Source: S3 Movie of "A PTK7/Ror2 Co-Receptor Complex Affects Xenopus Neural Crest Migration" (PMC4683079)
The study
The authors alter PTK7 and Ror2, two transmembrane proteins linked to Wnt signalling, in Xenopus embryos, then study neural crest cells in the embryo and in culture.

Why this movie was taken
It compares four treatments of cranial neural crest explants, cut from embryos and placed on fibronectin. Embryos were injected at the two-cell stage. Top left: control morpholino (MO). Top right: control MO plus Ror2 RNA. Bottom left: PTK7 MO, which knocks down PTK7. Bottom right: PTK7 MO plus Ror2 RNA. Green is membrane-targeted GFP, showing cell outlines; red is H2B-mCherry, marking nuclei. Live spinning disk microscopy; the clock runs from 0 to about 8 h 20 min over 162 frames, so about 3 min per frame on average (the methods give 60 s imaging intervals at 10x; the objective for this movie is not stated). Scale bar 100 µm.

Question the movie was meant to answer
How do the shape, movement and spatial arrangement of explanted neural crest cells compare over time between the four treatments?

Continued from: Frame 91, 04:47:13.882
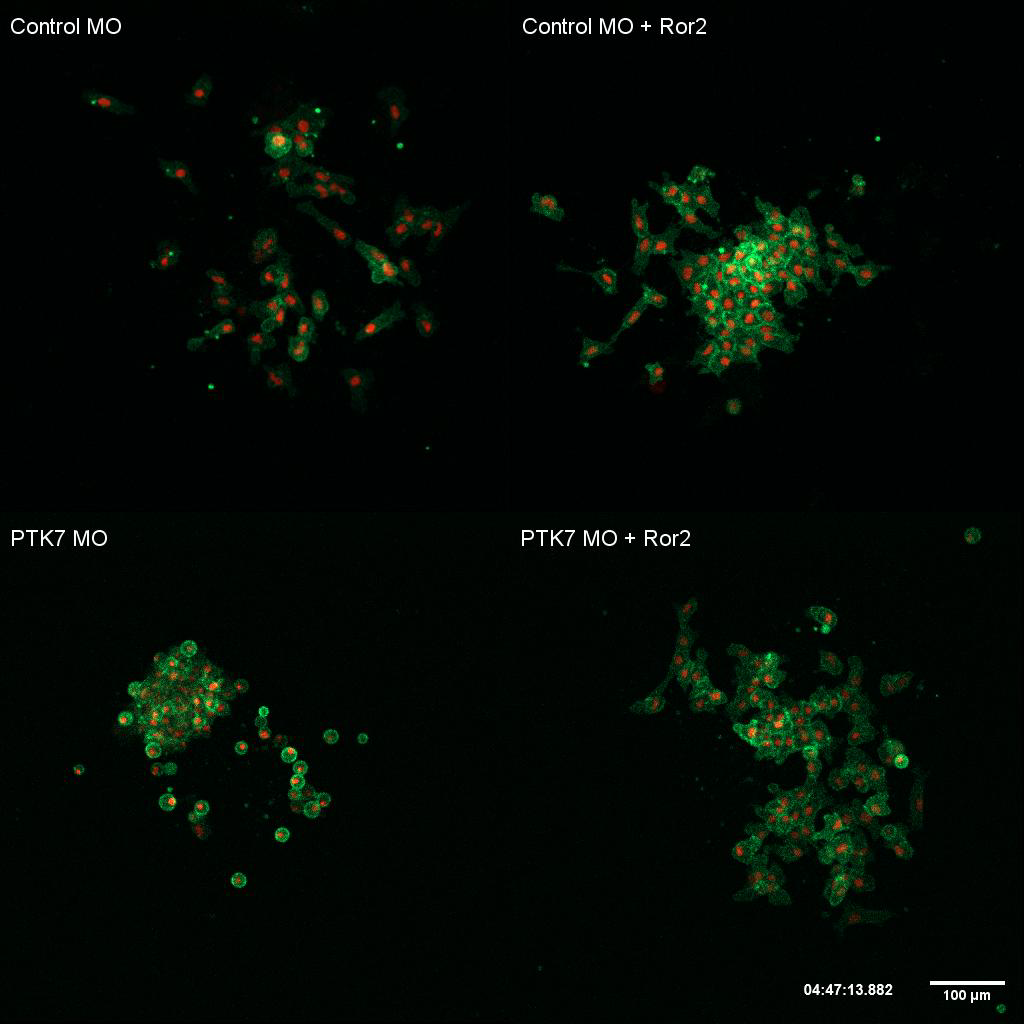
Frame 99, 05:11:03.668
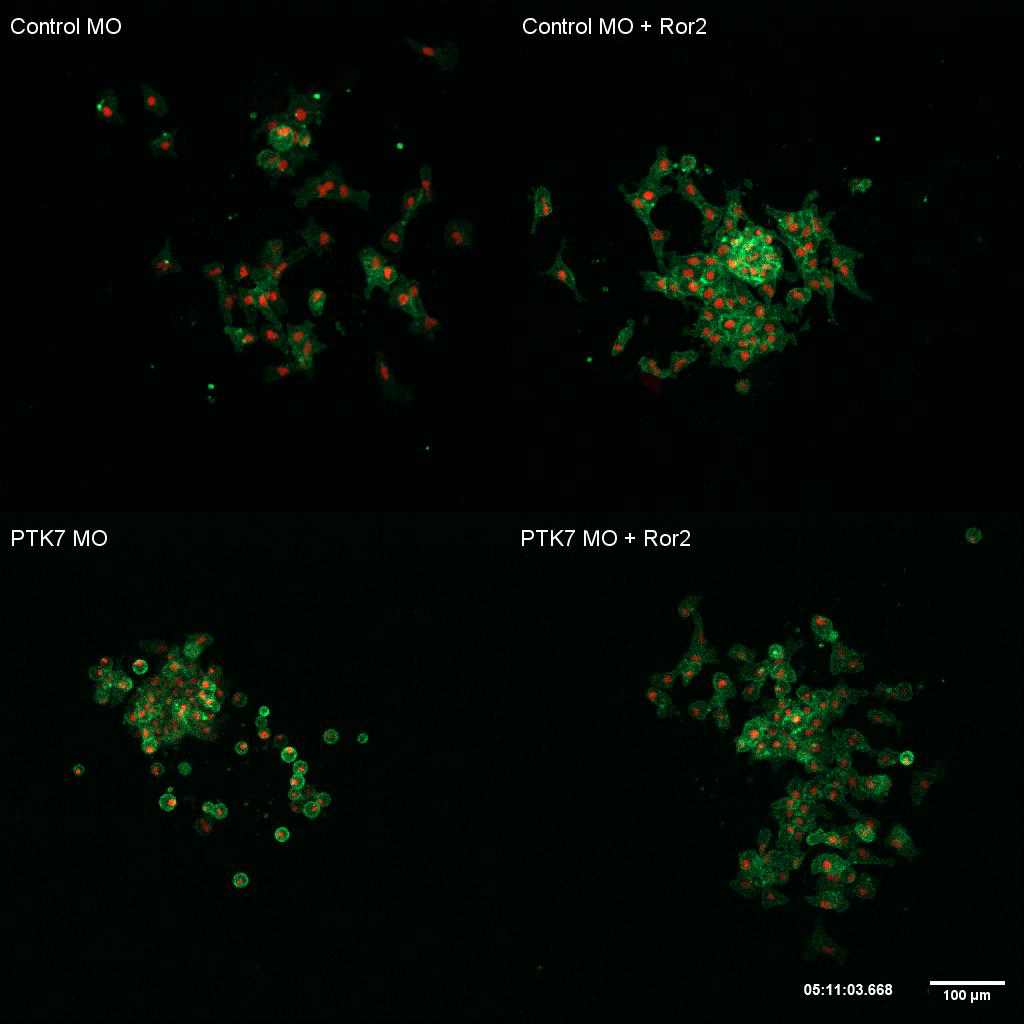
The crowded core of the control plus Ror2 explant tears loose from its surroundings. Between about 4:50 and 4:56 it contracts into a rounded, densely packed ball, while clefts open beside it and the surrounding cells flatten. This speed suggests elastic recoil: probably core cells with strong mutual adhesion and little grip on fibronectin pull together once outward traction breaks their links to the spreading sheet. Edge behaviour stays reversible: the freed strand reconnects to the sheet around an open space, while one single cell crawls about 60 µm further out.

Control cells keep dispersing, with one outer cell covering roughly 90 µm in 24 min, although the lower group remains in contact.

The rescued islands (PTK7 MO plus Ror2) loosen along their flanks and the upper chain thins, but many contacts hold.

PTK7-depleted cells now show some activity: from about 5:00 a small group separates from the core and the upper margin becomes angular. Some probably attach late, so the whole-cluster drift I stressed earlier may include weak traction; the free round cells remain mostly static.

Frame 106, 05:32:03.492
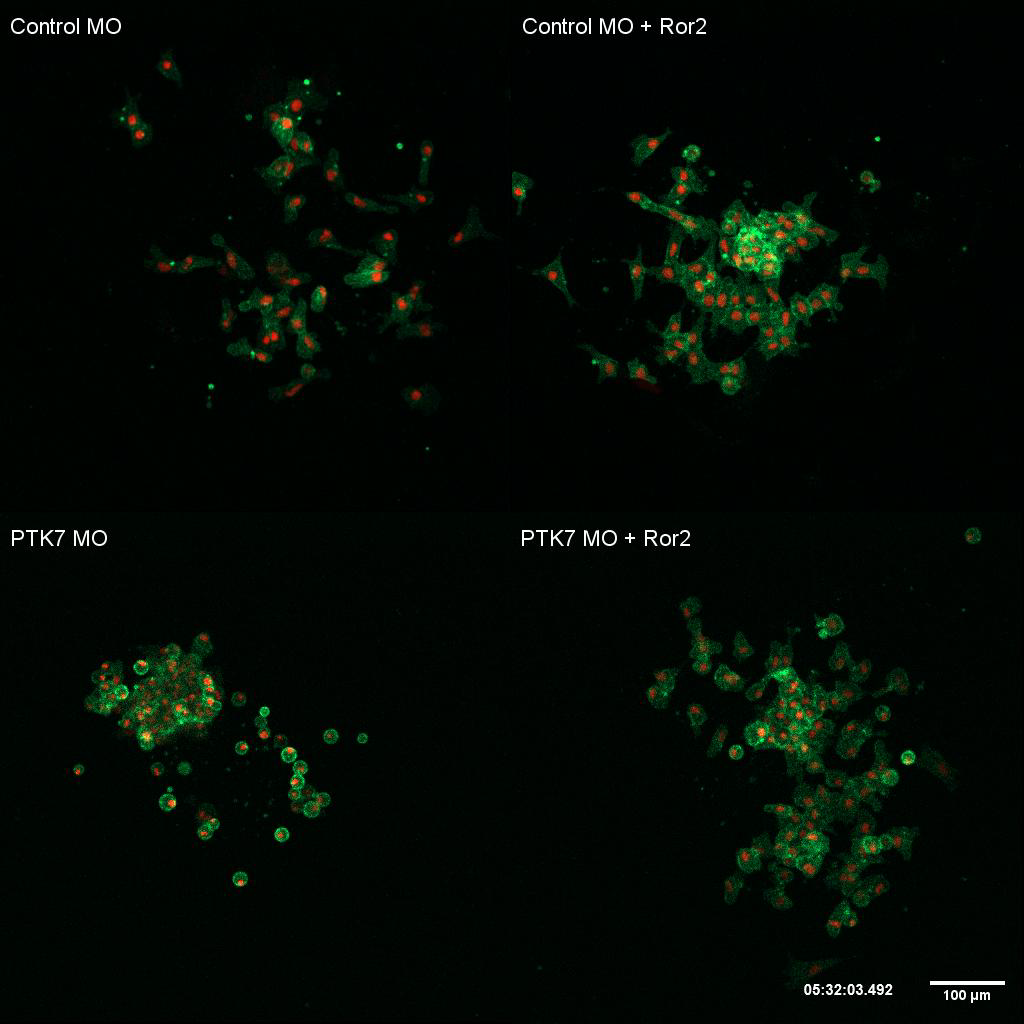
The control plus Ror2 sheet is breaking up from its edge inward, with links snapping in steps. The strand around the open space parts at about 5:17. By 5:23 its cells lie in a chain drawn out from the sheet, while the cells above form a separate group that sheds one crawler by 5:32. The lower sheet thins and holes open from about 5:29, probably as cells pull against neighbours. The dense core stays packed but has closed its cleft with the adjacent lobe, so its release last interval was only partial.

Control cells keep roaming: one leaves the field after roughly 95 µm in 15 min, and the lower group loosens into elongated cells, though two outer cells meet.

In the rescued explant (PTK7 MO plus Ror2), the upper chain breaks up and more single cells appear along that flank, but large islands hold.

The PTK7-depleted group that separated touches the core again by 5:32, so that separation was reversible. One cell still projects from the upper margin and the flattened cell left behind stays spread, so late attachment is limited to a few cells rather than absent. The rounded free cells barely move.

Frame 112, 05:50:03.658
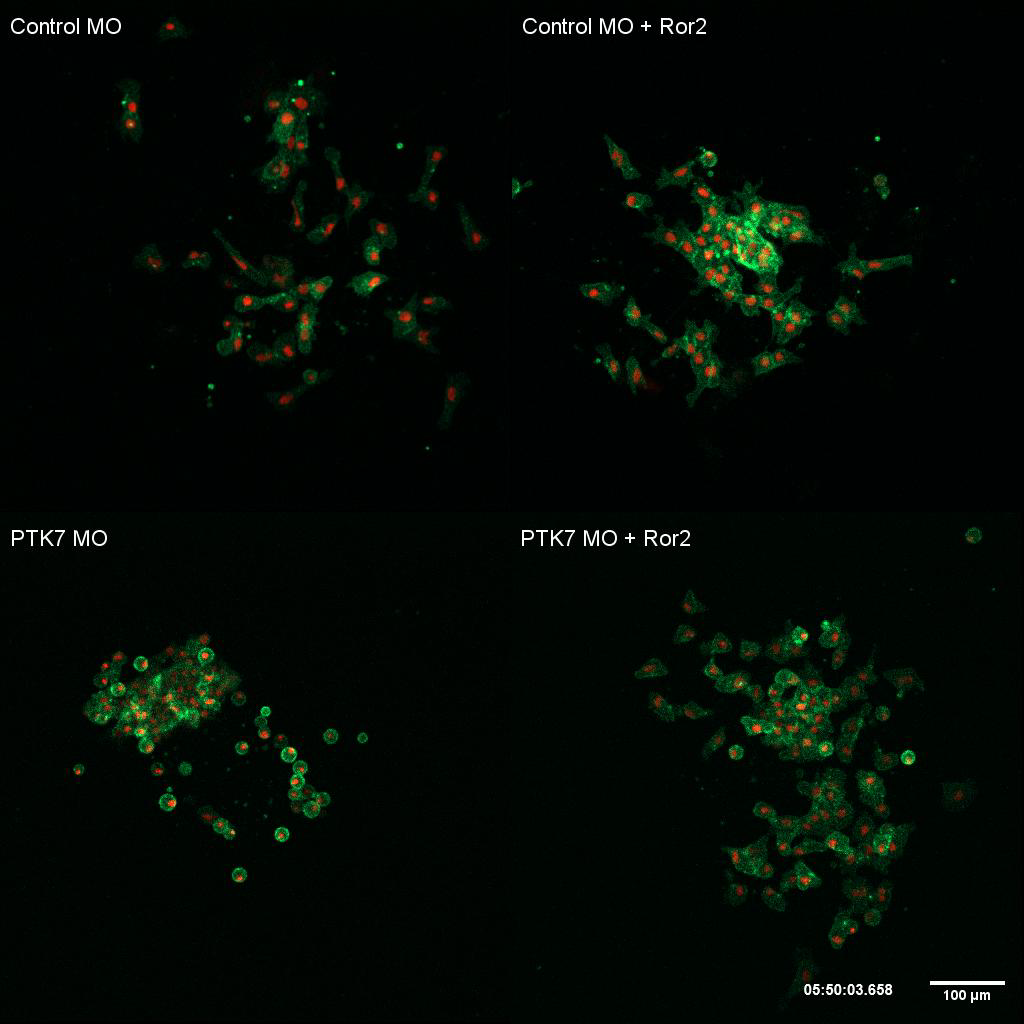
The control plus Ror2 sheet now tears apart between its core and its lower edge. The holes seen earlier merge, and by about 5:41 the lower cells form a separate island. One cell still bridges the gap through a long thin process, which shortens by 5:47 as the cell rounds up. This fits opposing traction thinning and then breaking the last contacts. The drawn-out strand partly rejoins the cells beside the core, releasing a single cell, while the core stays dense.

The rescued sheet (PTK7 MO plus Ror2) splits across its waist into upper and lower islands. Cells from the former upper chain are now mostly separate and more evenly spaced, consistent with mutual repulsion, though many contacts within islands persist.

Control cells are already dispersed; two outer cells each move about 50 µm.

The PTK7-depleted core becomes broader and more angular, with a faint fringe extending roughly 25 µm at one side. This favours some weak, late attachment at its margin, although loosening of the mass could look similar. Most of its free cells remain round and nearly static.

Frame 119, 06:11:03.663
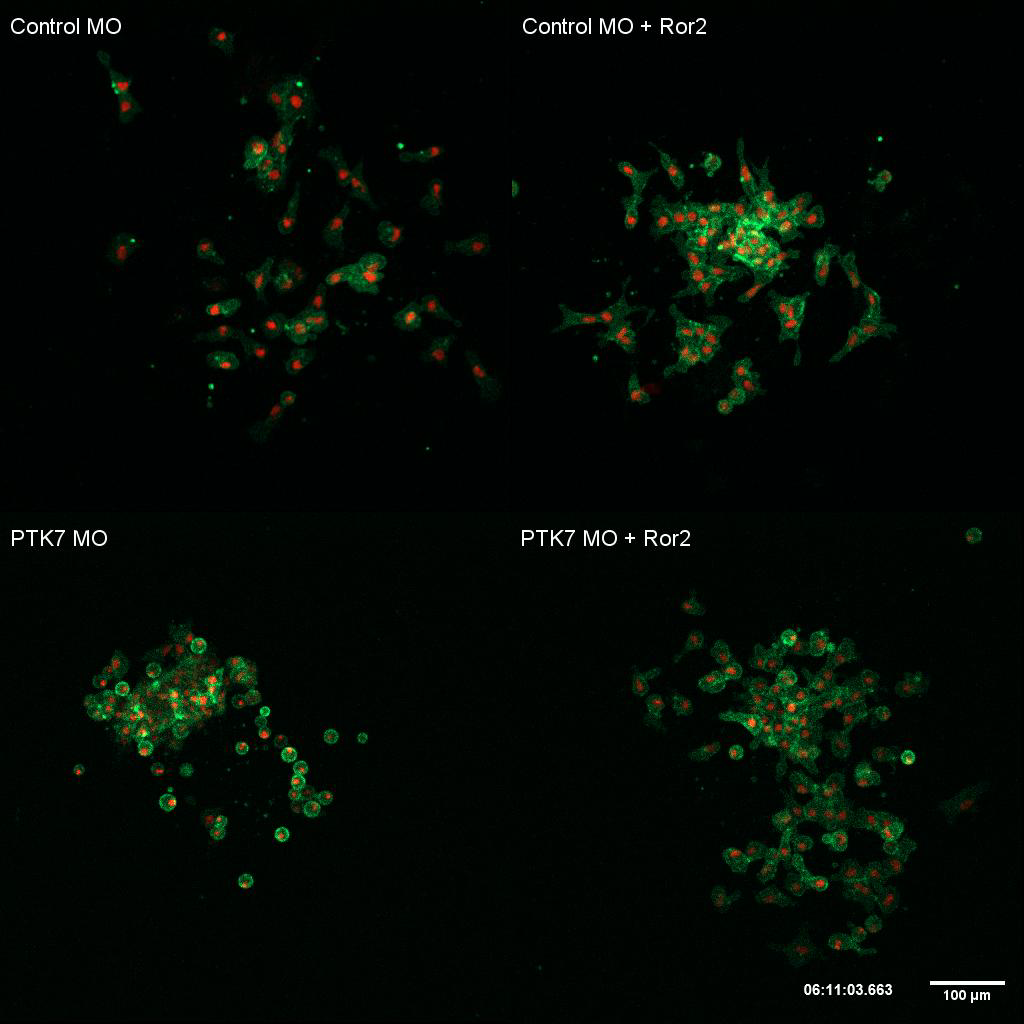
The control plus Ror2 explant keeps losing groups of cells from its flanks, but freed cells also rejoin. The band running down from the core thins and detaches at about 5:56 to 5:59, then shortens within minutes into an angular island of a few cells, probably through contractility once the tension is released. Meanwhile cells scattered on one flank link into a small group with long processes, and on the other they form a stretched arc. Adhesion and traction thus stay in competition. The core remains dense, although its upper cells now send long protrusions outward. Two rounded cells lie side by side from about 6:02, where one dim cell was evident at 5:59. Each is about as large as the earlier one, whereas division should leave smaller daughters, so a second poorly attached cell coming into focus is likelier.

Control cells remain dispersed and motile: one outer cell moves about 70 µm, though some cells regroup.

The rescued cells (PTK7 MO plus Ror2) open a space within the lower island but keep links around it, and a distant rounded cell becomes a spindle.

Marginal cells bulge from the PTK7-depleted core without dispersing, consistent with weak attachment; most free cells hardly move.

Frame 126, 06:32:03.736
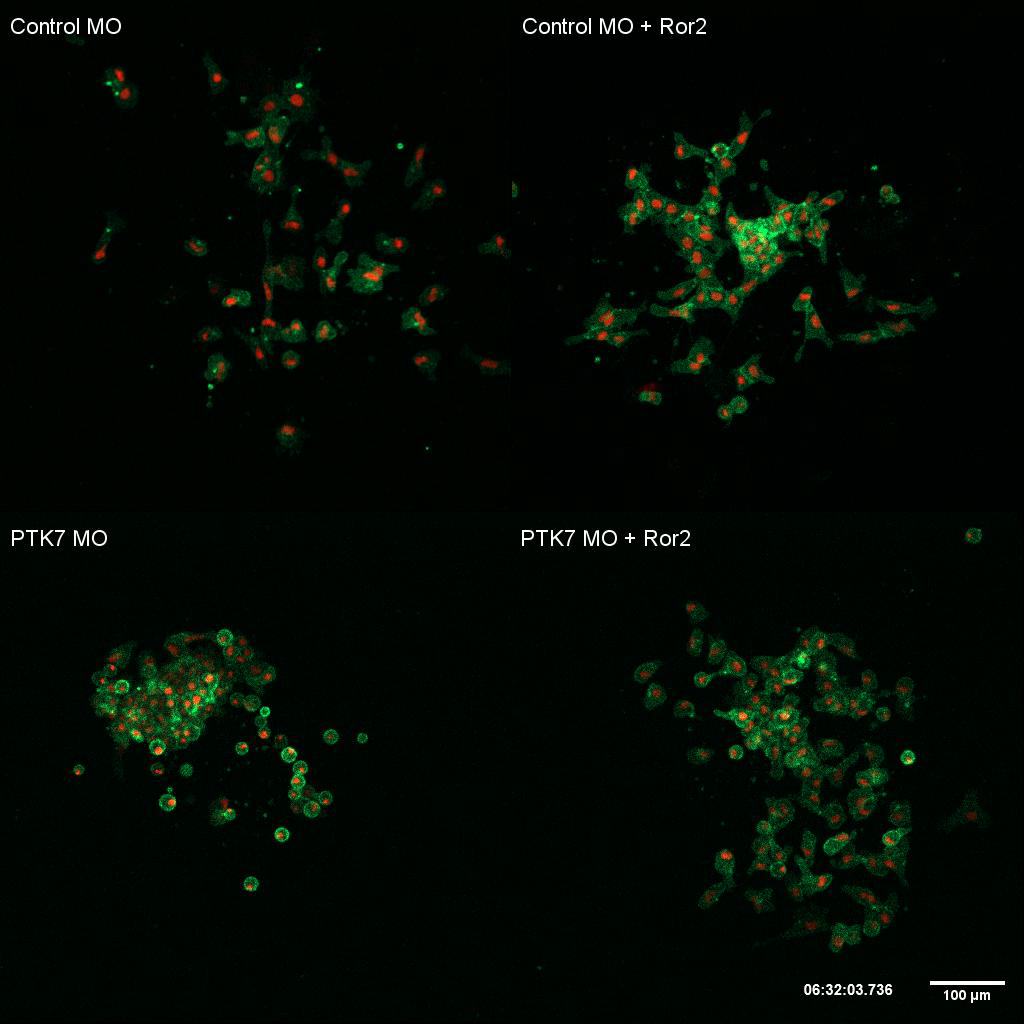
The crowded core of the control plus Ror2 explant is now separating from the sheet on its flank, while contacts elsewhere are made and lost. The lower island reaches up and links to cells below the core by about 6:17 to 6:23, then stretches into a strand. By 6:29 its tip is left behind as a small cluster, while the upper cells stay in an arc beneath the core. By 6:32 a gap has opened beside the core, whose edges look taut and angular, fitting contractile tension shared through the remaining links. The outer arc breaks by about 6:23 into elongated cells and pairs. The two rounded cells stay paired and rounded.

Control cells are dispersed, though a few align into a thin chain.

The rescued cells (PTK7 MO plus Ror2) break the ring around the lower island's space into smaller groups, yet a few bridge the waist, so that split was partly reversible.

The PTK7-depleted core gains an arc of flattened, elongated cells along its upper margin by about 6:26 to 6:32, and a thin process trails from its lower edge. Attachment now involves several marginal cells at once, although the core stays packed and most free cells stay round and static.

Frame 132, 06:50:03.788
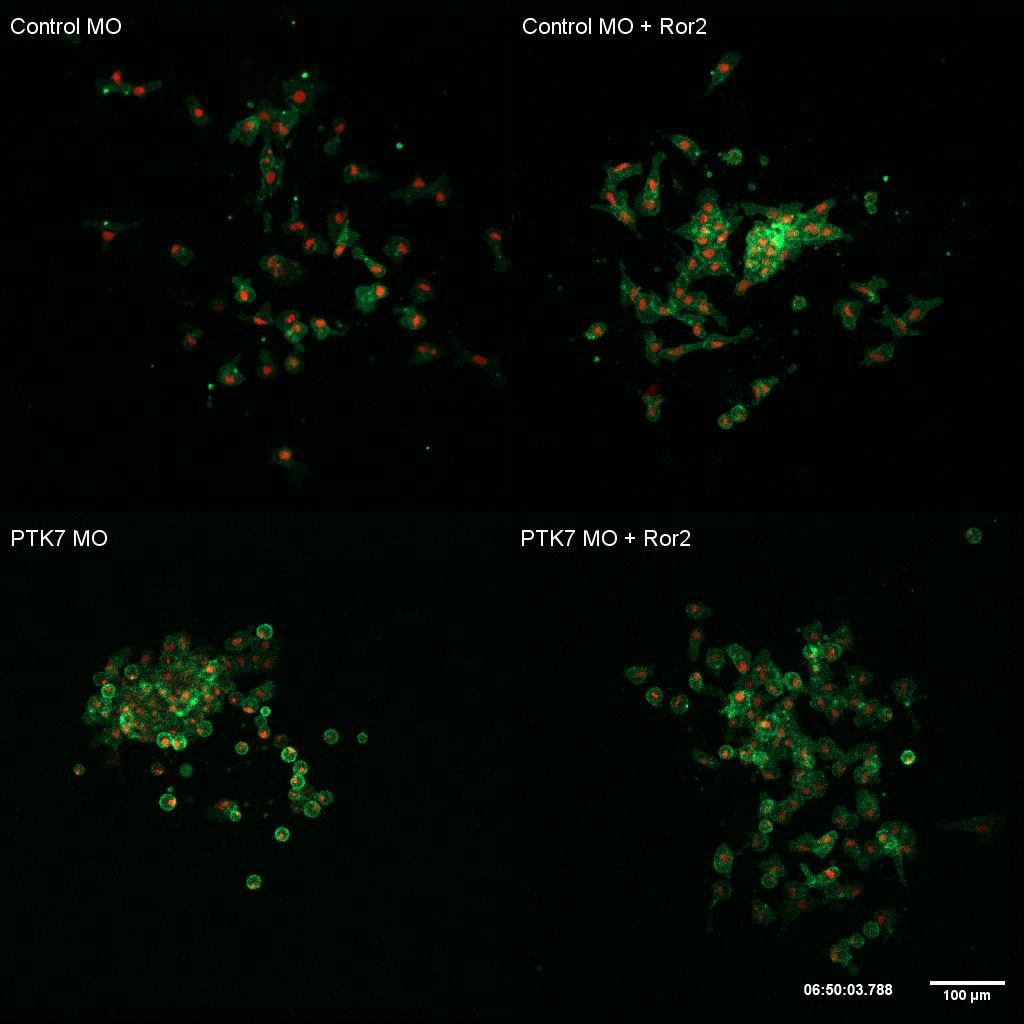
The control plus Ror2 explant now divides into three main parts: the dense core, the lobe beside it and a lower group. The gap beside the core narrows again around 6:41 to 6:47, with the arc below still linking them. By 6:50 that link has broken and the core and lobe are separate, so some contacts re-form before failing, as expected if traction slowly outcompetes adhesion. Edge cells leave first: one at the top breaks free by about 6:38 and crawls roughly 90 µm outward, with a trailing tail, and a flank group detaches around 6:41, then loosens into elongated cells. Extra Ror2 therefore permits fast single-cell migration.

Control cells remain dispersed; their thin chain has broken up, so that alignment was transient.

The rescued cells (PTK7 MO plus Ror2) rearrange, some clustering at the lower flank, while the waist stays bridged.

PTK7-depleted cells keep their late attachment: the arc along the upper margin reshapes into a group of angular cells that fans out beside the core, and a faint flattened cell lies at its lower edge. The core itself stays packed, and most free cells stay round and nearly static.

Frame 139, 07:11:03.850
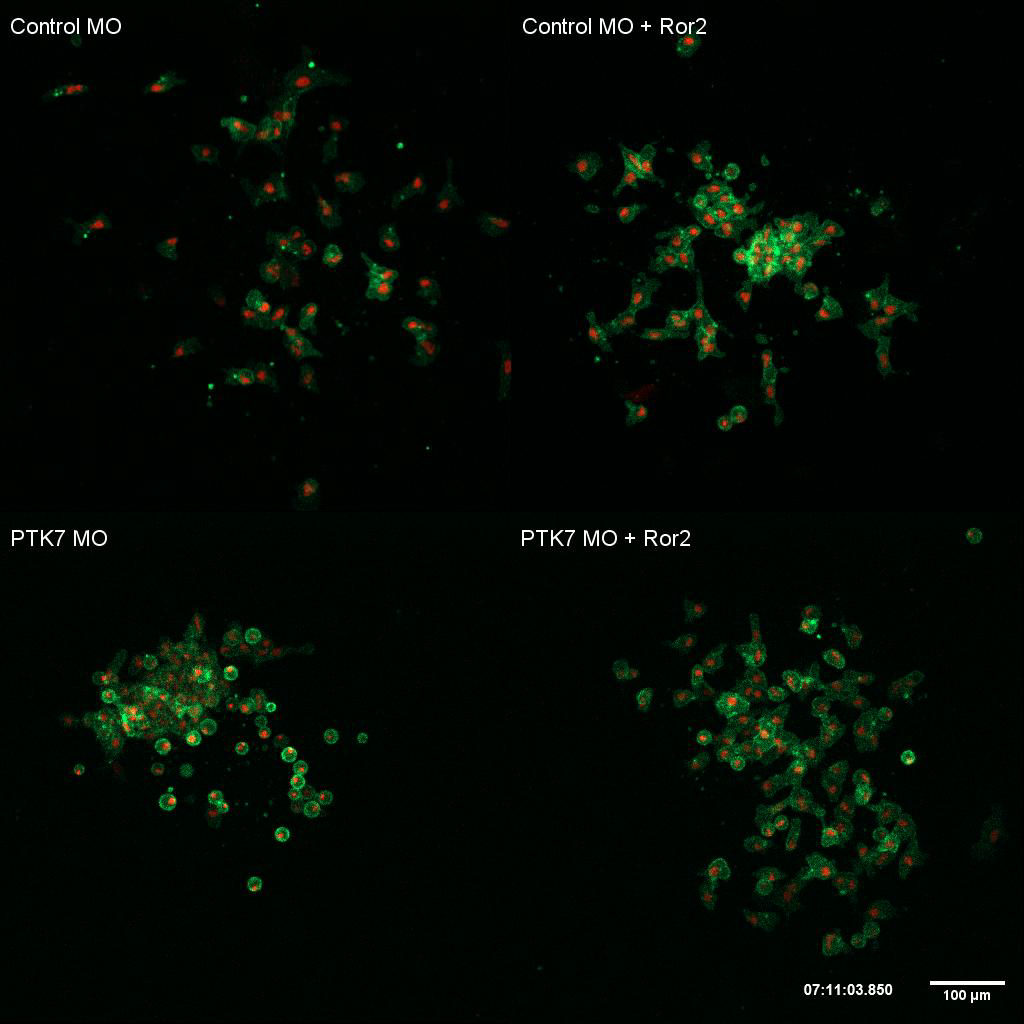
The control plus Ror2 explant keeps fragmenting. The lobe briefly touches the core again around 7:05, then divides by 7:11 into a rounded upper cluster and a looser lower group. The core's pointed edge shortens and rounds, probably as cells retract protrusions and adhesion plus contractility dominate. Below, a cell extends a thin process of about 50 µm toward the lobe's remnants, while flank cells regroup. The two rounded cells remain unchanged beside each other after an hour, fitting poor attachment.

Among control cells, a pair stays close until about 7:05, then draws apart from roughly 35 to 120 µm over the whole interval, consistent with mutual repulsion.

The rescued cells (PTK7 MO plus Ror2) become more evenly spaced with wider gaps, though many contacts persist.

The PTK7-depleted core projects pointed cells at several margins, and the spread cells at its upper flank pull away as a small chain, one extending a long process. A few cells thus attach, protrude and separate, yet the mass stays cohesive and most free cells remain round and static.

